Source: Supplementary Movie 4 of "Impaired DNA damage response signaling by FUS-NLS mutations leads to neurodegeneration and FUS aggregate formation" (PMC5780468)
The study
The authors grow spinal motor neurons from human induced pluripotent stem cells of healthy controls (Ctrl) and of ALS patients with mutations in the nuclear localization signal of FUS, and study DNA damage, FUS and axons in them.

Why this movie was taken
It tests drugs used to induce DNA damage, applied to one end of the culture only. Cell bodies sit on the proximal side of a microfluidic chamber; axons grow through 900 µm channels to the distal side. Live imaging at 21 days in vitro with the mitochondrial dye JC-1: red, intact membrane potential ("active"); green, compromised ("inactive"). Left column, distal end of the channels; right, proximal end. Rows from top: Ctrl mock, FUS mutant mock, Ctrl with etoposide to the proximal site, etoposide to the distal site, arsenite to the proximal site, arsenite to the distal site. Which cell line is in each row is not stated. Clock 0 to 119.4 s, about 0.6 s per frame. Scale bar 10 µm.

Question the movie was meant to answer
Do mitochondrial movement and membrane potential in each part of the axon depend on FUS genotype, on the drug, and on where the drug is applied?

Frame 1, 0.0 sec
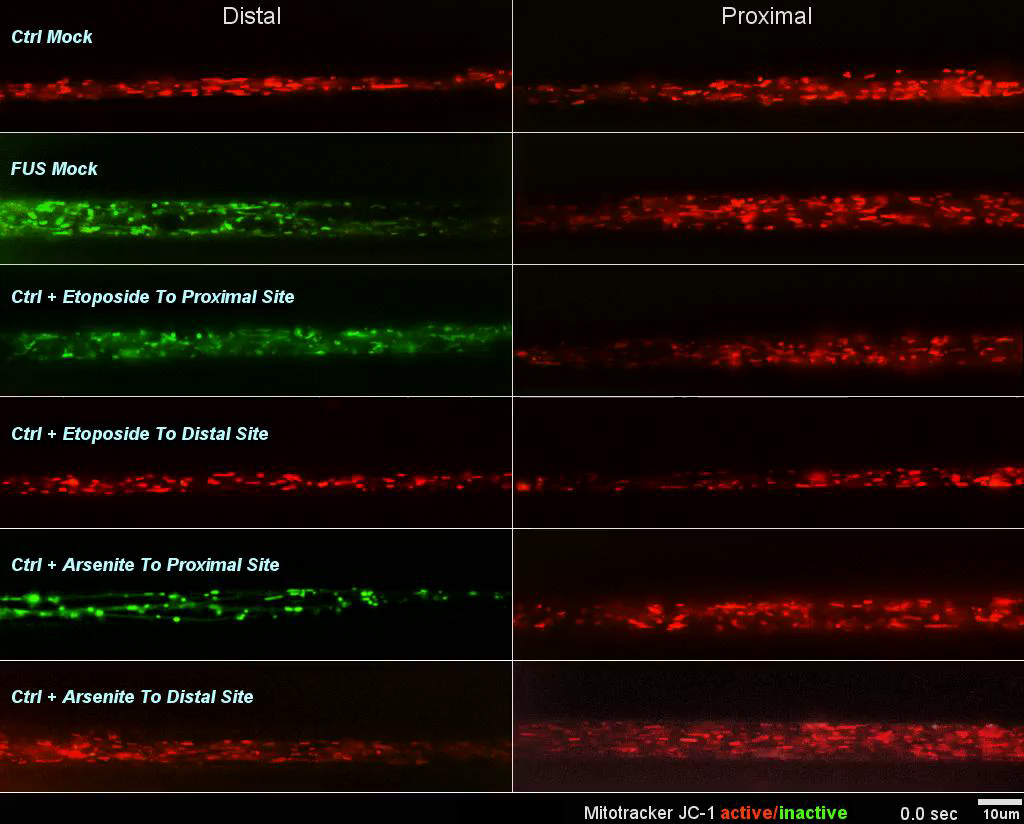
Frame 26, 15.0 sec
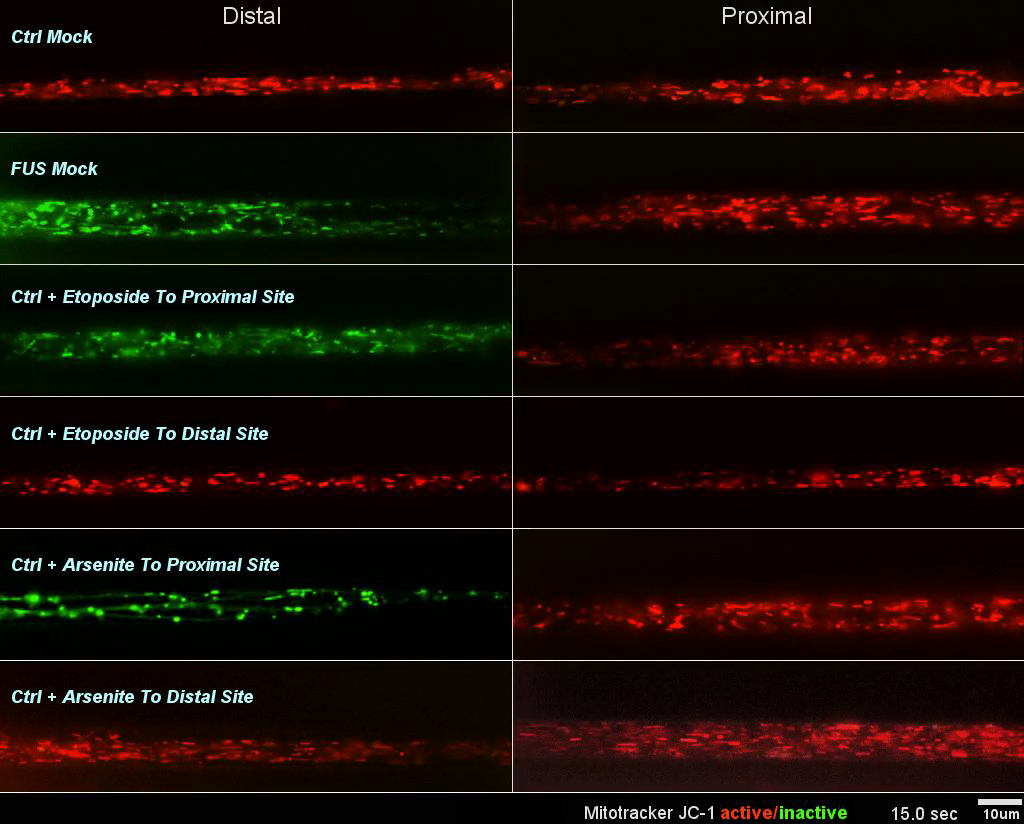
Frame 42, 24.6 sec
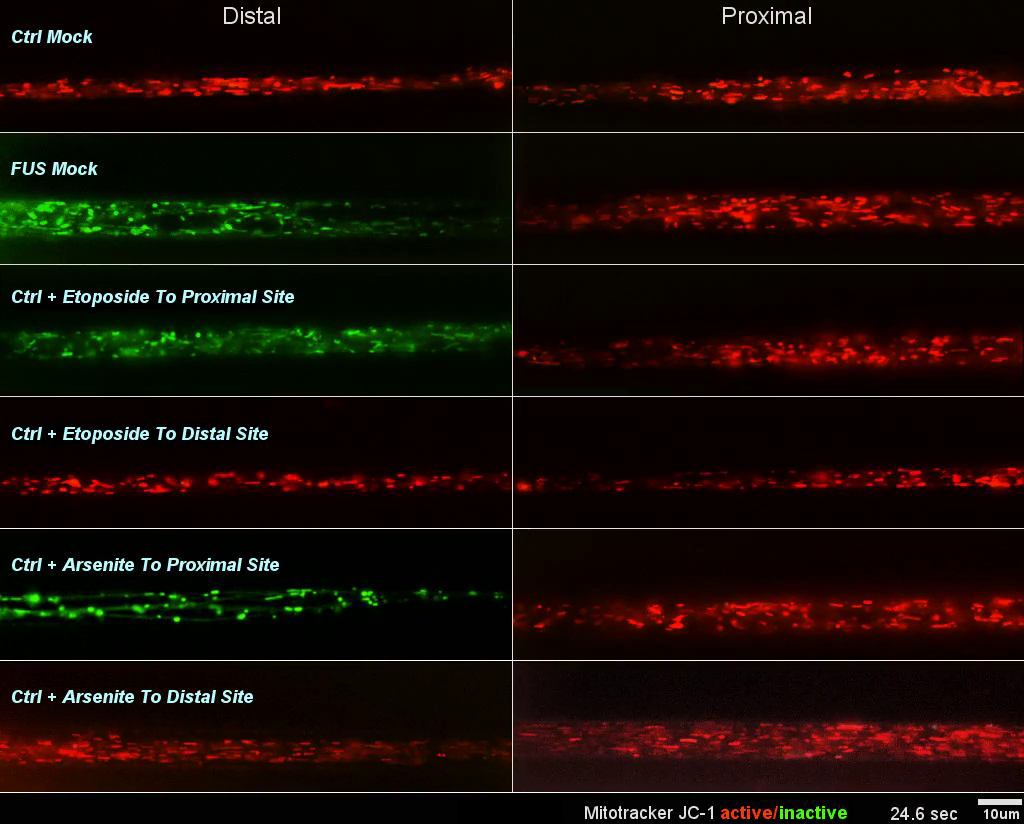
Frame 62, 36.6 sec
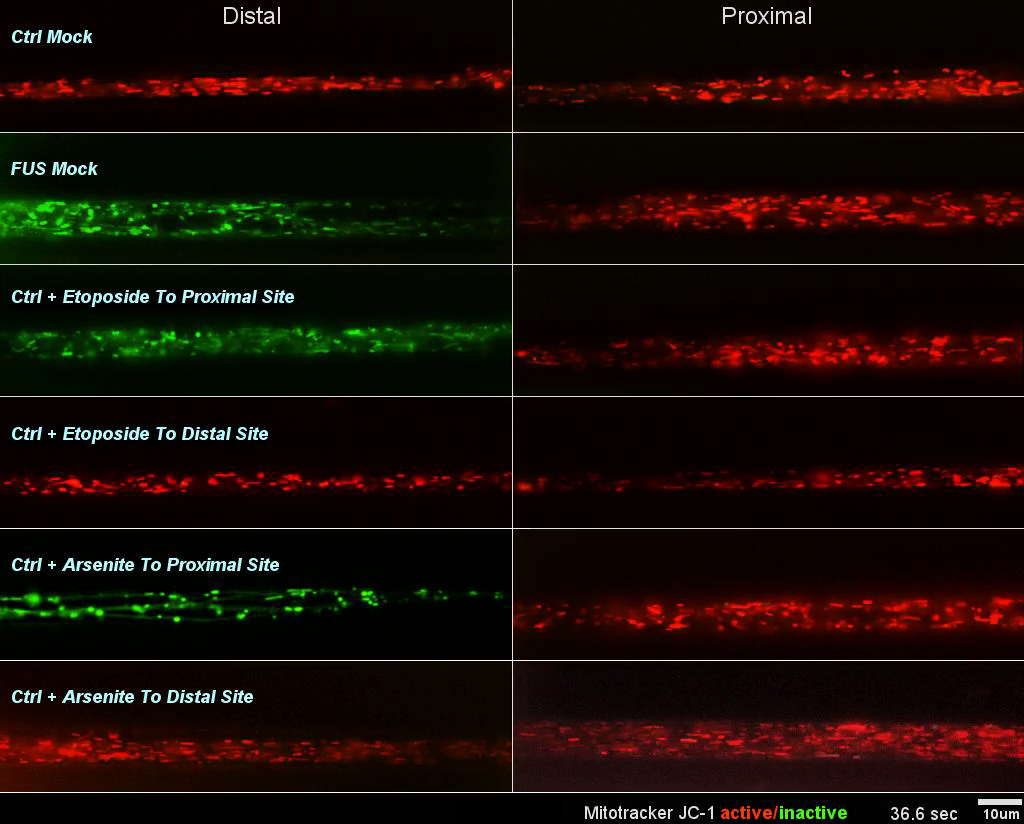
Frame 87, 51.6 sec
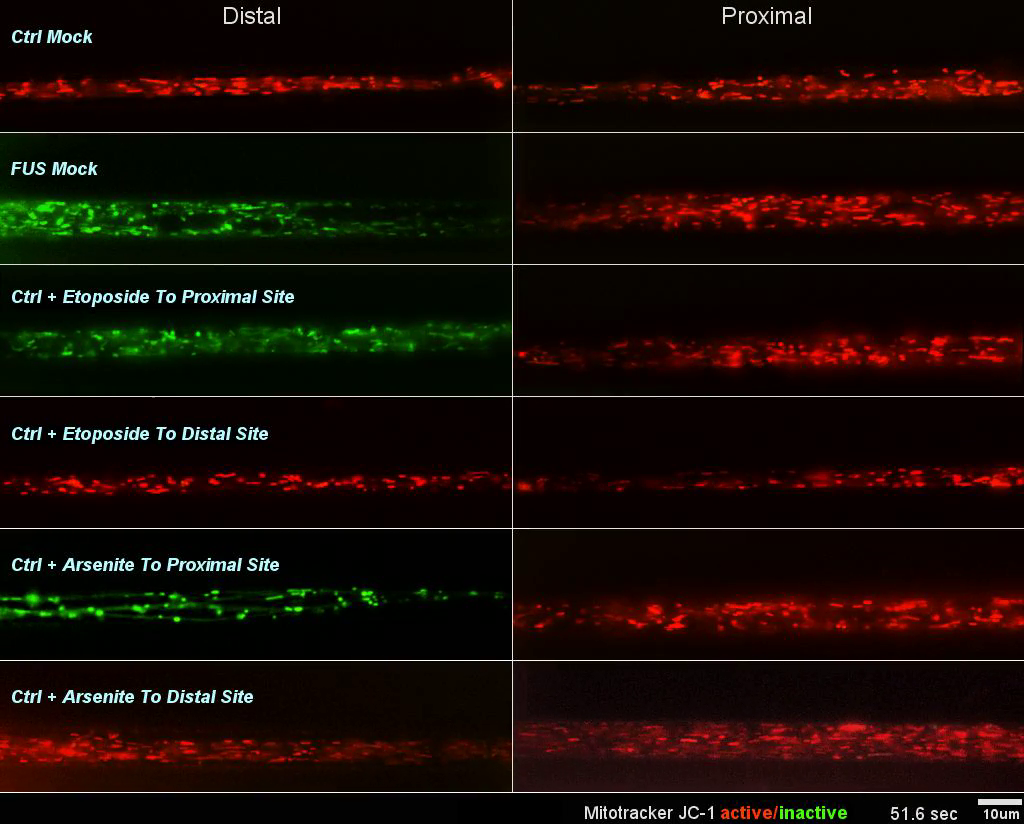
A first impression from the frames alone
Distal axons resist direct drug exposure but fail when the drug is given at the soma side. Seen in frames: distal mitochondria keep the JC-1 aggregate signal and keep running after either drug is given distally. They show only monomer signal and make no long runs after proximal dosing, while the proximal segment nearest the drug stays polarized. Established knowledge: arsenite is a general oxidative and thiol toxicant, so axonal mitochondria should be direct targets; etoposide mainly needs topoisomerase II on DNA. Inference: for arsenite the result is more surprising than for etoposide. It points to a soma-made signal or lost supply rather than local toxicity. Unequal drug delivery between the two sites is the main alternative.

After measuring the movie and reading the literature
Drug at cell bodies, not axon tips, harms
In one recording per condition, arsenite or etoposide given to the cell-body side left far-end axonal mitochondria still and depolarized, while the same drug given to the far end left them polarized and moving; this is the authors' own published and plotted result.

What is untested comes first: nobody measured drug in either compartment in the material I read, and nothing here separates a soma-made signal from lost supply.

In this chamber the far part of a motor axon can be exposed to a drug without the cell body, or the reverse. The first reader saw that distal mitochondria stay red and mobile when arsenite or etoposide is given distally, but turn green and stop when it is given at the soma side. The pixels agree for 2 of 2 drugs, one field each. Distal red/green is 9.7 in the untreated control, 19.5 and 12.2 after distal etoposide and arsenite, and 0.14 and 0.19 after proximal dosing, as in the FUS mutant (0.18). Moving fraction is 0.129 in control, 0.052 and 0.101 after distal dosing, 0.0002 and 0.0008 after proximal dosing; synthetic movers in the still panels were detected. All six proximal panels remain red and mobile.

The pattern recurs for lysosomes with arsenite and mitochondria with a PARP1 inhibitor. It is incomplete for lysosomes after proximal etoposide and proximal PARP1 inhibitor. One apparent support falls away: the lysosome panels labelled 'Ctrl + Etoposide to distal' in Movie 5 are the recordings labelled 'Ctrl' in Movie 3; one PARG-inhibitor panel in Movie 9 is likewise 'FUS' in Movie 3. No Movie 4 drug panel matched Movies 3, 5 or 8.

Remote failure after drug action at the soma is the likeliest cause. The unharmed proximal segment and the distal-to-proximal medium gradient argue for it. Distal nocodazole and oligomycin do slow organelles, but that was imaged outside the channel, so it does not prove delivery to the Movie 4 window. Dose is the chief rival: the arsenite chamber concentration is not in the Methods passage read, and by inference the same flow carries distal drug toward the somata over 72 h. GFP does not explain the colour, because distally dosed arsenite panels are red.

The paper reports all of this: in its text, in Supplementary Figs. 3-5 for etoposide in three of three control lines and Fig. 6 for arsenite in one line, and in the movie caption. Elsewhere, distal H2O2 harms mouse motor axons more than soma H2O2, and axon-only cisplatin causes local degeneration. Arsenite's distal harmlessness deserves a dose check, but it is not a new observation.

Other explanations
1. Unequal effective dose (about 28%). The soma may simply be more sensitive, or distal drug too dilute. For: no assay or distal dose-response found. By inference, distal-to-proximal flow over 72 h also carries a distal dose toward the somata; full equalization of 200 and 100 ul would leave up to about a third of the dose there, so the null would mean a threshold or little flow rather than clean isolation. Against: the distal window is upstream, just inside the exit.
2. Proximal drug leaking to the distal side (under 5%). Against: flow direction; unharmed proximal segments.
3. Colour or GFP artefact (under 5%). FUS-GFP line is used for arsenite and shares the green channel. Against: arsenite-distal is red (12.2) and motion agrees independently.
4. Chosen fields or mislabelled panels (about 5%). Panels in Movies 5 and 9 are labelled untreated in Movie 3. Against: no Movie 4 drug panel matched Movies 3, 5 or 8; box plots agree.

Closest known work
PMC5780468 (opened): the source; same finding and conclusion. Nothing is left as new.
PMC4359927 (passages read): opposite asymmetry; 1 mM H2O2 in mouse motor neuron explants with muscle. Distal dosing caused axon degeneration within hours, soma dosing caused none visible over about 18 h. Different oxidant, dose, time and readout.
PMC7817838 (passages read): axon-only cisplatin damaged axonal mtDNA and degenerated only those axons, with almost no nuclear gammaH2AX. Different drug and mouse neurons.
PMC10252208 (word search only): FUS-ALS organelle motility follow-up; no mention of arsenite or etoposide matched.
PMC13484514 (title and opening only, not opened): soma versus axon transcriptome in FUS-ALS.

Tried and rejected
Spot tracker: shuffled frames gave as many long runs and its scale was misread; replaced by the slant-stack with shuffle null and spike-in.
Lysosome movies as independent support for etoposide: rejected. Movie 5 'Ctrl + Etoposide to distal' (both panels) is the same recording as Movie 3 'Ctrl' lysosomes (template match 0.92 and 0.97 at frame 1, 0.83 and 0.90 at frame 151; unmatched pairs at most 0.28), also by eye in a check. Movie 9 'FUS + PARG inhib. to proximal', proximal panel, is Movie 3 'FUS' proximal (0.78, 0.86). Which label is right cannot be told; the movies alone do not show why.
Panel reuse as an explanation of Movie 4: no drug panel matched. Movies 1, 2 were not checked.
Movie 11 as proof of drug delivery into the channel: rejected, the field is outside the channel.
First script ran out of memory.

